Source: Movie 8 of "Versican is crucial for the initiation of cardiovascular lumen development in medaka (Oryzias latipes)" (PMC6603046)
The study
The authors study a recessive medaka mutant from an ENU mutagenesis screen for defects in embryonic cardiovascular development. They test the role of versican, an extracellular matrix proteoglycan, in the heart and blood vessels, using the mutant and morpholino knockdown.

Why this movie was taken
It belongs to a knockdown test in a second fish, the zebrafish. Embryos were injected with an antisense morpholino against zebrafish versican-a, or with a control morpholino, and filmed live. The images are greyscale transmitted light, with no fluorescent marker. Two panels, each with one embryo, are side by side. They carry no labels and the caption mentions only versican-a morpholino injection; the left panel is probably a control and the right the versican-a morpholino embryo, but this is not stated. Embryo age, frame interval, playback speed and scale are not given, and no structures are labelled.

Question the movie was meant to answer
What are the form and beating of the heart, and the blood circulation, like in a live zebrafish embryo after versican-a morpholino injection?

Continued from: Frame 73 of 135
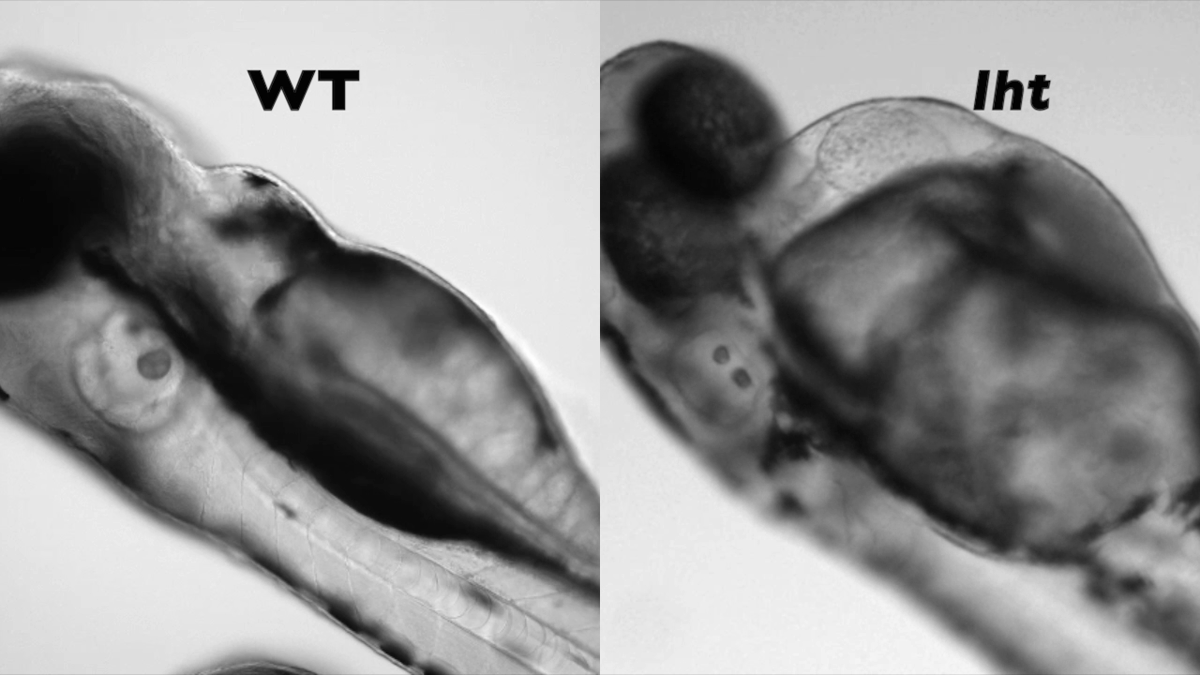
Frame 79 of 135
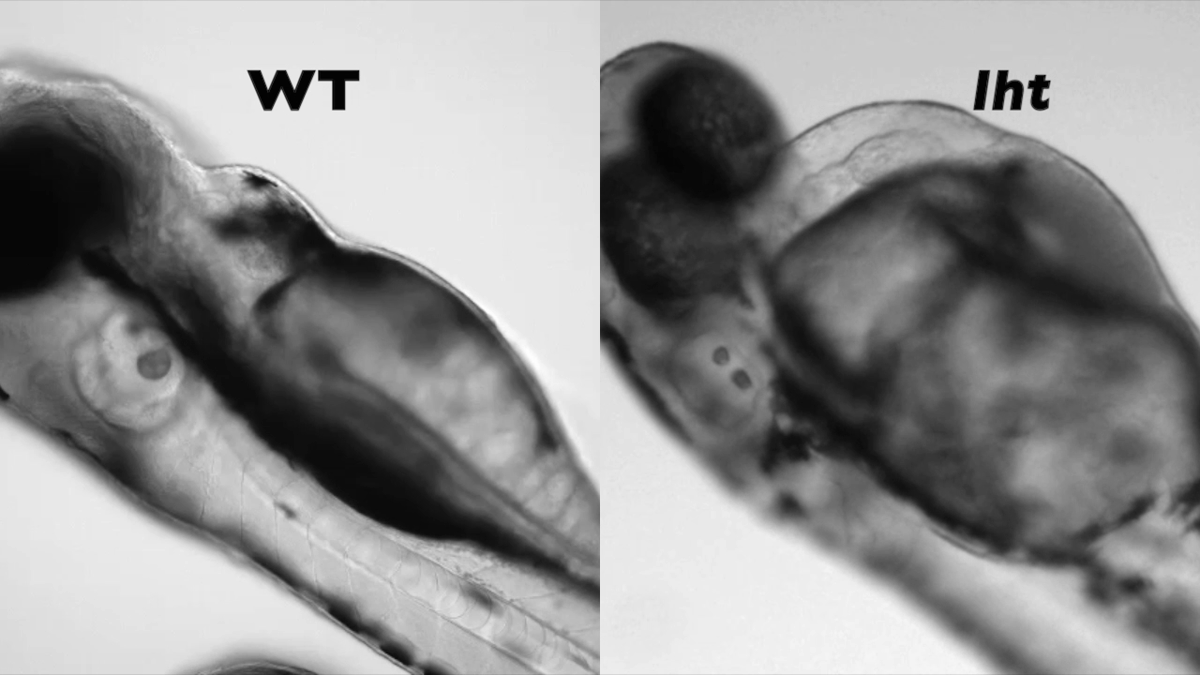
The *lht* heart goes from its diastolic pause into another full systole, about 15 to 16 frames after the last, so its pacemaker is still holding a steady rhythm. The atrium stays broad for the first frame or two. Its head-side wall then draws in while the crest remains fairly high, giving a more angular outline, and only afterwards does the crest drop to a low, scalloped fold. Muscle at the head end may shorten first, or blood may shift before the whole wall tightens; without a visible electrical or calcium signal, the direction of conduction is a guess.

Blood cells are still plentiful at that first inward step, and some now lie across the widening junction with the ventricular segment. The segment is clearly enlarged by the time the atrium is flat, so at least part of the atrial stroke probably goes forward. Output to the arteries is still unseen.

The wild-type atrium, empty at the start, refills and ends rounded and granular.

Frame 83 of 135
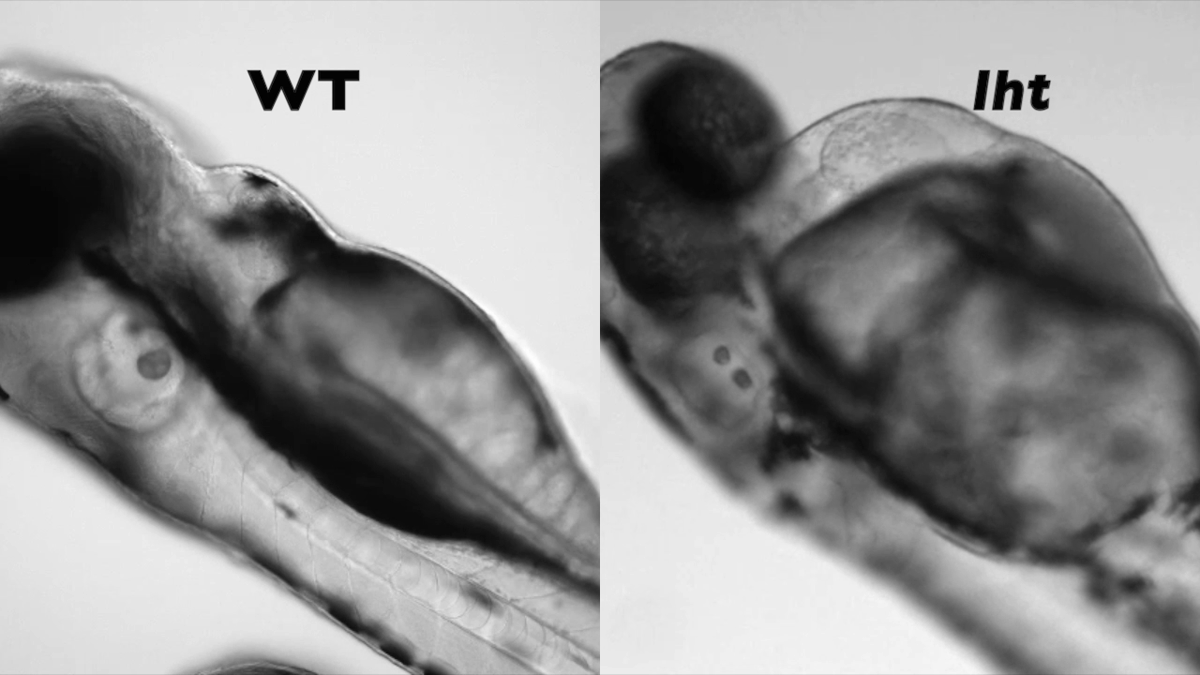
The *lht* heart passes from atrial end-systole into rapid filling, adding another regular cycle. The atrium is held as a low, scalloped fold, then rises into a rounded dome and finally swells toward the head. Several neighbouring frames are nearly identical, so the steps may seem more abrupt than the real relaxation.

Fine granules already speckle the half-expanded dome, and they become coarser and denser as it fills, so blood entry and wall expansion probably overlap. The tail-side part stays paler, as it does in the full chamber, so this distribution does not reveal the direction of inflow. The ventricular segment toward the head narrows again as the atrium expands, continuing the alternation of the two chambers. That order is normal and leaves both venous filling and some leak through the junction open.

The wild-type atrium is full and granular for the first part of the interval, then contracts and pales at the end. This is about 10 frames after its previous emptying.

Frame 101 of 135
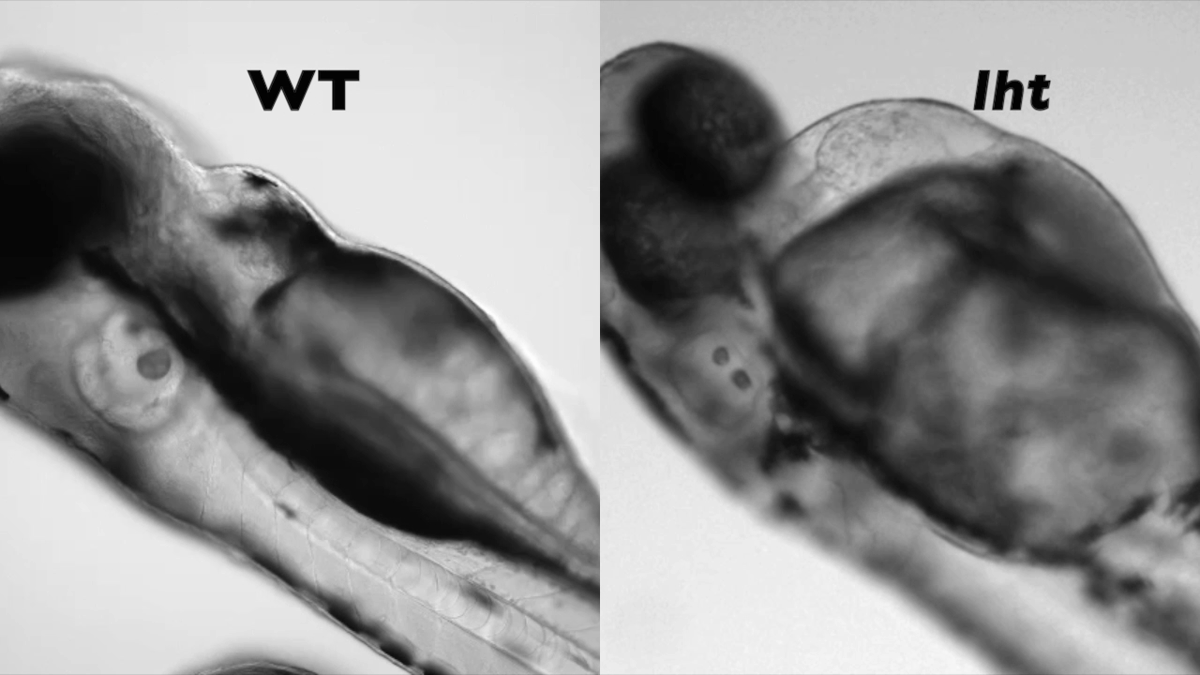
The *lht* heart completes another full beat and returns almost to its starting volume, so it is cycling in a steady state rather than failing over these beats. The atrium stays distended through the first part of the interval while its blood cells shift. It then collapses to a low fold about 16 frames after the last systole, and refills within roughly six frames. Similar filling each time means that whatever blood leaves is replaced before the next contraction, but blood shuttling back and forth would balance just as well as true circulation.

The ventricular segment toward the head swells as the atrium collapses and shrinks as it refills, so the two chambers keep a one-to-one, atrium-first rhythm. The pericardial oedema remains.

The wild-type heart beats faster in the same time. Its atrium, empty at the start, is full by about frame 91, empty again by 93 to 95, and rounded and granular at the end. Its emptyings are about 12 frames apart here, against about 16 in *lht*.

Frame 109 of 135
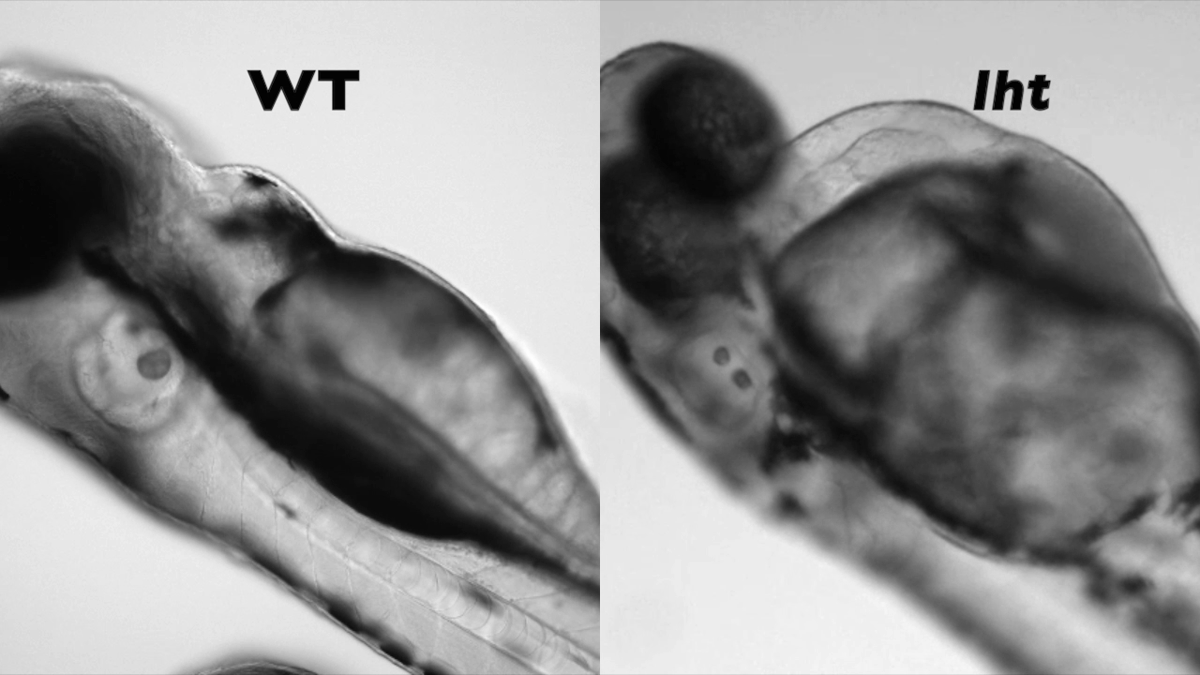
The *lht* heart ends its diastolic pause with another full systole, about 15 to 16 frames after the last, so the pacemaker keeps its rhythm without drifting. For most of the interval the relaxed atrium stays rounded while its blood cells shift inside an almost fixed outline. Its head-side wall then draws in with the crest still high, and at the next image the chamber is a low, buckled fold with few granules. This repeats the earlier sequence, so narrowing at the head end before full collapse looks like a consistent feature of the beat, although it does not establish the direction of conduction.

The ventricular segment toward the head fills out at collapse. The pericardial dome sinks slightly over the atrium while the outline over the yolk bulges, so this movement gives no sign of blood leaving the sac, and no artery is seen receiving it.

The wild-type atrium begins full, empties at about frame 105 and is already refilling at the end, about 10 frames after its previous emptying.

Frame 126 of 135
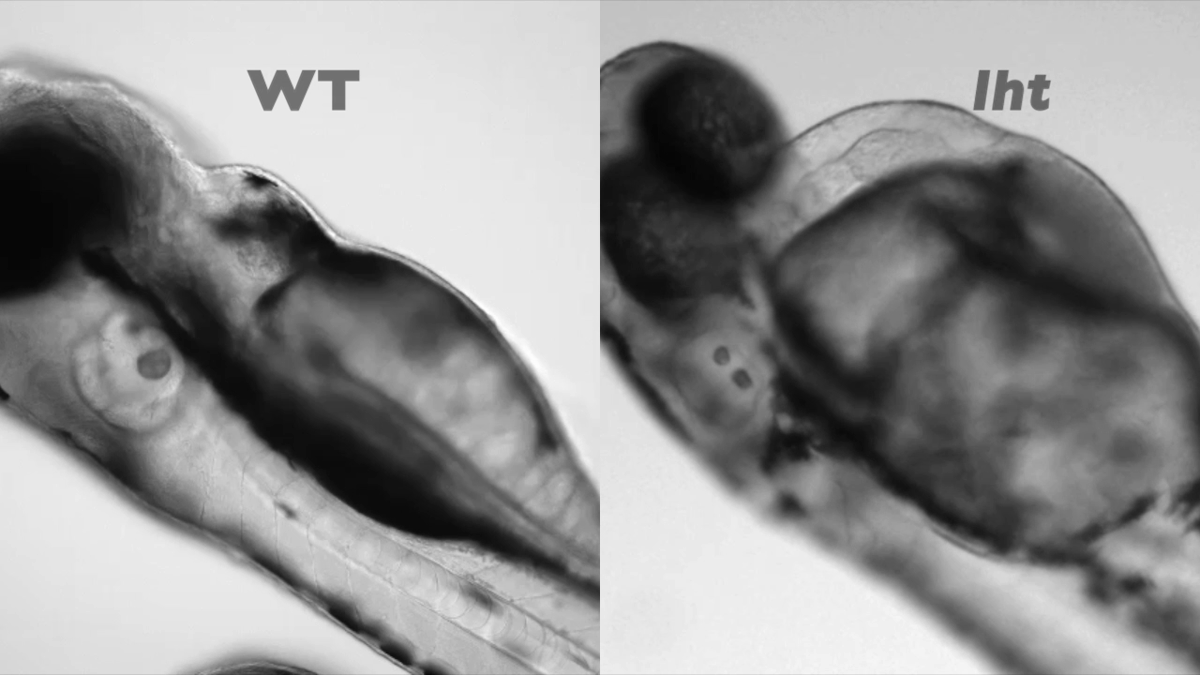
The *lht* heart makes another full beat on its usual schedule, while the wild-type heart again cycles faster. The *lht* atrium lifts as a dome, packs with blood cells within about six frames, stays distended, then draws in with its crest still high. By the end it is again a low, buckled fold, about 16 frames after the last systole, and the ventricular segment ahead of it has filled out. Filling and emptying remain complete enough to repeat, so the defect is not simple contractile failure.

The wild-type atrium fills with granules, turns pale at about frame 117, then becomes rounded and densely granular again. This emptying comes about 12 frames after the last, in a cycle that averages 11 frames, against nearly 16 in *lht*. If both recordings play at the same speed, *lht* beats at about 70% of the wild-type rate. A slower beat could reflect altered pacemaking, developmental delay or poor general health. Forward output from the *lht* ventricle remains unproven.

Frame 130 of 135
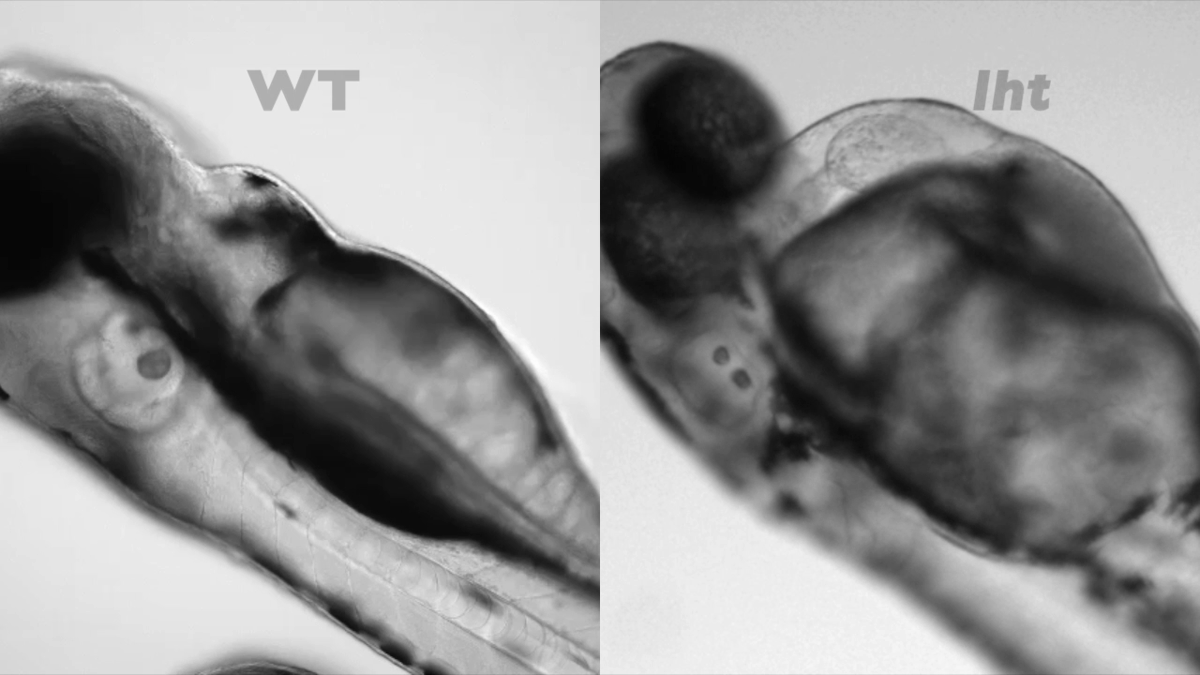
The wild-type heart contracts again: the atrium beside the yolk empties and starts to refill. It begins rounded and packed with blood cells, loses most of its granules within about two frames, and by the end dark specks are returning along its yolk side, where venous blood would be expected to enter. The emptying comes about 10 frames after the previous one, in keeping with an 11-frame cycle against nearly 16 in *lht*. The ventral chamber, partly visible between pigment cells, becomes more sharply outlined and granular as the atrium pales, as a ventricle receiving its blood would.

The *lht* heart meanwhile passes from atrial end-systole into another rapid filling. Its fold stays low briefly, lifts, then rounds out with coarse blood cells. The ventricular segment toward the head narrows at the same time, and the pericardial dome rises slightly over the atrium. The filling could come from the veins, from leak through the junction, or from both. The oedema persists although both chambers keep contracting and relaxing.

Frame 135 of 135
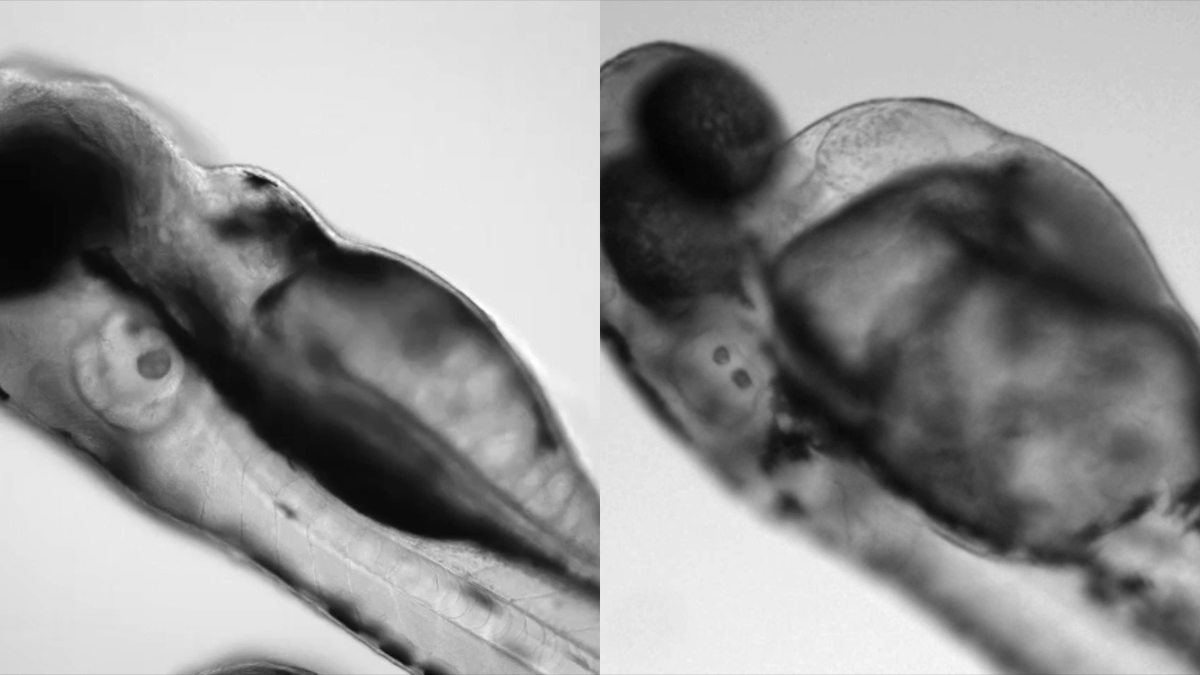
The *lht* heart ends the movie in atrial diastole, completing its filling and then holding its volume. The atrium begins as a rounded bulge with coarse blood cells, widens over two or three frames toward both the head and the yolk, and then stays broad, with the ventricular segment ahead of it narrow and dark. The wild-type atrium refills steadily and ends granular and rounded.

Across the movie, the *lht* atrium contracts and relaxes rhythmically and the ventricular segment answers each atrial stroke, so the swollen pericardium does not reflect an arrested heart. The beat is slower than in wild type, and the two chambers lie stretched in line. In the wild-type trunk, blood cells change position throughout and those in the cardinal vein move toward the head, so venous return is visible there. The *lht* trunk is out of focus and shows no moving cells, so neither flow nor its absence can be claimed. Inefficient pumping, perhaps with leak through the junction, remains possible. If loss of versican-a underlies this phenotype, disturbed cardiac jelly and chamber shaping could contribute, but this movie shows no matrix.

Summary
A fish embryo's heart fills from veins crossing the yolk, contracts and ejects blood toward the gills and body. Both hearts here beat with two chambers in turn. In the *lht* embryo, a large thin-walled atrium and a smaller ventricular segment toward the head lie in line in a pericardial sac swollen with fluid. The atrium is collapsed at frame 1 and again near frames 16, 31, 47, 63, 79, 95, 110 and 126, about every 15.8 frames. Each beat has a fast collapse into a buckled fold, refilling within about six frames and a long full pause. The ventricular segment widens as the atrium collapses and narrows as it refills. The beat neither slows nor weakens through frame 135, while the oedema persists. The wild-type heart is compact and partly hidden by pigment. Its atrium empties near frames 7, 17, 29, 39, 51, 61, 73, 83, 95, 105, 117 and 127, about every 11 frames, and the chamber beneath the ventral skin fills with cells as it does so.

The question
The movie answers much of it. Heart form differs: the wild type has a compact, folded heart in a snug cavity, while *lht* has a distensible atrium and a ventricle stretched in line in a distended sac (frames 1, 21 and 63). Beating is regular in both, with the atrium first. If the two recordings play at the same speed, *lht* beats at about 70% of the wild-type rate; no absolute rate can be given without a frame interval. Circulation is answered for the wild type only. Its trunk vessels show moving blood cells throughout, and those in the cardinal vein move toward the head. The *lht* trunk is out of focus, so its lack of visible flow is not evidence of absent flow. The *lht* label reads like a mutant name, although the embryo looks like a zebrafish, so the movie cannot confirm the morpholino, and one embryo per group cannot establish cause.

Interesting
First, in *lht* the ventricular segment enlarges at each atrial collapse (frames 15, 63 and 95) and shrinks during atrial filling. I am fairly confident that blood enters it, because its outer wall rises and the junction retreats. Whether it then ejects forward or partly leaks back is unknown. In wild-type zebrafish, some reverse flow at this junction is normal before valves form (PMC2773122), so leak alone would not be abnormal at that stage. High-speed imaging of labelled blood cells would test it.

Second, the pericardial dome sinks over the emptying atrium while the outline farther tailward, over the yolk, bulges (frames 47 and 63), and the reverse happens at filling. The motions recur with each beat. They suggest that the beating heart pushes fluid or yolk around, so dome height is not a measure of blood leaving the sac. Volumetric imaging would settle this.

Third, the *lht* embryo has a smaller, simpler ear and a bulkier yolk (frame 1). General delay, toxicity or a stage mismatch could explain this. A direct role is also possible, since versican a is expressed in the growing projections that form the zebrafish ear's semicircular canals (PMC9458858). Delay could also explain the slower beat. Stage-matched siblings, a dose series and RNA rescue would help.

